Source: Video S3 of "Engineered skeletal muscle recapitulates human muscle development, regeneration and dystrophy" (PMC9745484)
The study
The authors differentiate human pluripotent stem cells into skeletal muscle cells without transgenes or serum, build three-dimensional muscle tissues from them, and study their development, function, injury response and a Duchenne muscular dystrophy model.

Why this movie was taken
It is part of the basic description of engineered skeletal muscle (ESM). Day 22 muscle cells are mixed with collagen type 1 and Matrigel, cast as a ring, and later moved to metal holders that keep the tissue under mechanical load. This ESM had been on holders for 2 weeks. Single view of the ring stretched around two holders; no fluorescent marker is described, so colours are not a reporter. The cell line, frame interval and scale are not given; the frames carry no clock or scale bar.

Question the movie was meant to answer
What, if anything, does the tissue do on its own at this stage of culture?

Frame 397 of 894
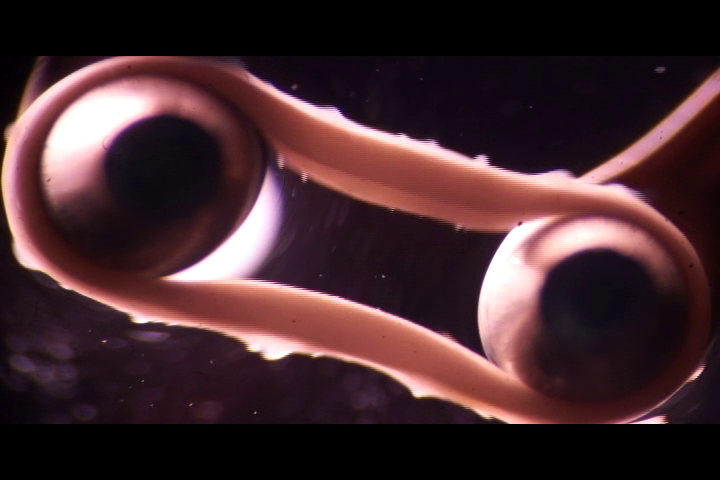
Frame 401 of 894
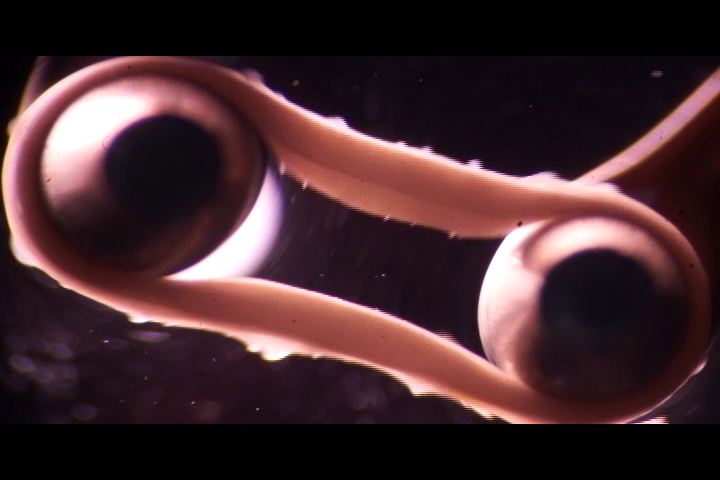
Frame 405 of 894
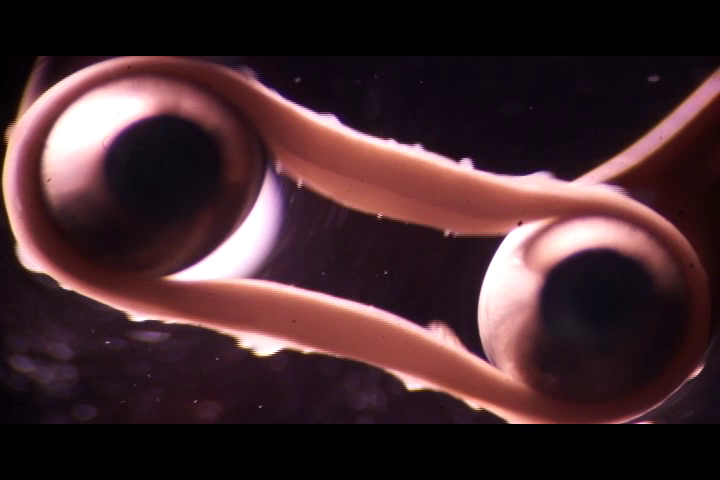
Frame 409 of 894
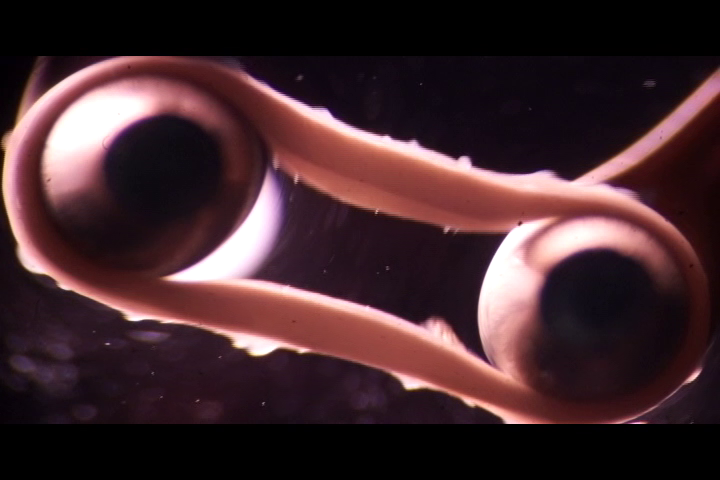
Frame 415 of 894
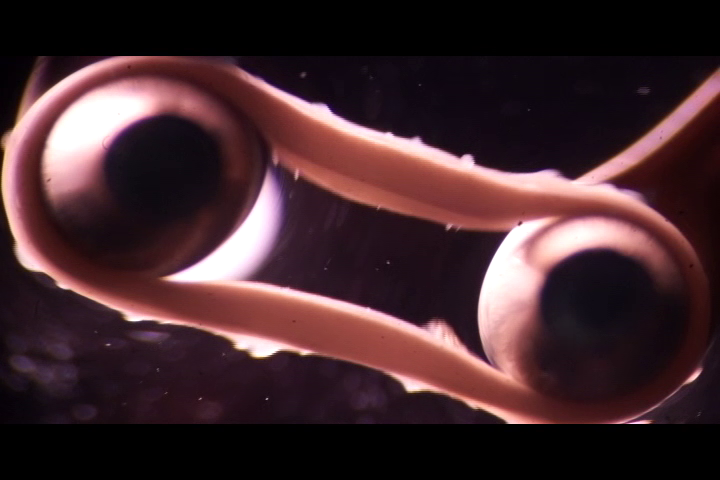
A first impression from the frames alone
The cord seems to roll about its long axis during each twitch, first one way and then back the other. Seen: early in the second episode (681, 683) the outer-edge knobs flatten into the silhouette and the bright outer margin widens, as if that face turns toward the viewer. Later (685-693) the knobs stand out again. At 401-405 and 689-693 the paler inner band broadens, and at 401 and 689-699 a second small inner-edge spike appears beside the middle one, where the resting frames show almost nothing. Sliding along the cord does not readily bring hidden surface features into view; rotation does. Inference: active myotubes may be off-centre or obliquely or helically arranged, so contraction adds torque to shortening. This matters because the notes' outer versus inner shortening (8% versus 3%) was measured on silhouette features and could be partly a projection of rolling. The flattening looks stronger at 683 than at 397, so the rolling may differ between episodes or these frames may catch different phases.

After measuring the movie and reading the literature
Lab-grown muscle cord seems to roll when twitching
In the two spontaneous twitches filmed of one lab-grown human muscle ring, the upper arm seems to roll slightly about its long axis as it shortens, and the early edge changes went in opposite directions in the two twitches although the cord slid along almost equally; the cause is untested.

The decisive tests of rolling, a second viewing angle and a tissue landmark on the cord face, are missing. The specks proposed for that purpose stay still in the image while the tissue moves beneath them. What follows therefore rests on the edges of one upper arm, in one ring, over two twitches.

In the second twitch the bright outer margin first widened from 15.5 to 19.8 pixels, and 3 of 3 measurable knobs sank into the outline. Then the margin narrowed to about 11 pixels, the pale inner band broadened, and an inner spike absent from the averaged resting frames came into view. Such complementary changes on opposite edges are what a turning, knobbly cord would give. The cord also grew wider, so some change of section is probably mixed in.

The first twitch began the other way. The margin narrowed with at most a trivial rise beforehand, and the hidden spike was out by frame 399. Only 1 of 3 knobs clearly stood out more, however; one was mixed and one unchanged. Later two of the three flattened weakly, so there is a faint return phase. The first reader's "one way and then back" thus fits the second twitch well, and the first only weakly and in reverse order.

Along-cord motion was nearly matched. At slides of 12.6 and 12.8 pixels the margins were 12.0 and 18.0 pixels, and the sign held in 9 of 9 threshold settings. That is still one twitch against one. The lower arm showed no reversal at any of 3 sites.

A roll is the likeliest reading, at about 70%. Why its start should differ is untested. Different parts of the ring may fire first or harder, or the lower arm, which leads in both twitches, may turn the upper arm passively. The uneven fibres in Figure 3D allow the first idea; Figure 6 shows no evident oblique layout in its small fields. No calcium record exists.

The organoid movie helps only a little. A thread shifts both ways between the edges, but across 18 landmarks just 10 shift consistently on both occasions, and most lie near an edge.

The paper reports only spontaneous contractions. The nearest opened paper, PMC4337710, likewise shows spontaneous twitching, with no rolling in the passages read. Filming several rings with a side mirror and calcium imaging would decide. Until then, single-view shortening measured at the edges may include some roll.

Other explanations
1) Swelling or flattening of the section without rotation (about 18%). For: width rises in twitch 2, and dips in the left and middle parts at the start of twitch 1. Against: complementary edge changes and a revealed spike.
2) Height or tilt change under oblique light (about 10%). For: the margin is near saturation and partly shading. Against: knobs and spikes are silhouette features. Slide and lateral match do not exclude a change in height.
3) Interlace or blur (under 2%): combing is real but single fields were used.
4) Fixed helical or off-centre torque, the first reader's idea, as sole driver (about 15%): does not predict opposite starting sign without changed recruitment; untested.
5) Passive roll imposed by the other arm (about 30% as a cause of the early phase): the lower arm leads in 2 of 2 twitches. Causes 4 and 5 compete with recruitment, not with the roll itself.

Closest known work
PMC4337710 (opened, keyword passages; nearest): human myobundles twitch spontaneously, with video and calcium transients. Same: spontaneous twitching in engineered human muscle. Different: no rolling or twitch-to-twitch change in the passages returned. What is left as new is only the apparent roll and its opposite start in one ring.
PMC9745484 (opened; source): same movie, contraction only.
PMC5760720 and PMC7181829 (opened, keyword passages): spontaneous contraction of human bundles and microtissues; no twist passage returned.
PMC7031392 and PMC13123922 (not opened; abstracts): waves in cardiac rings; programmed twist in synthetic filaments.
Ten searches matched titles and abstracts only, so a description inside a paper or video could have been missed.

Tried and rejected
S3 face specks: image-fixed, would give a false roll; the automatic list in a check mostly returned edges. Knob D protrusion not measurable (0 fields); its template match dropped in twitch 2 only. Lower-arm margin test: no reversal at 0 of 3 sites; the (430,372) site includes a knob. Middle-spike, ring-end and holder templates lost their targets, and lower-arm boxes were partly off tissue. Pale-band values in left and middle segments jump near peak and are not used there. Spike loss at 683.5 is weak because the middle spike is faint at rest. S2 landmarks: 18 of 43 kept, mostly near edges; not independent. My first draft said the knobs never flatten in twitch 1; that was wrong (late phase). The 8% versus 3% shortening was not re-measured.

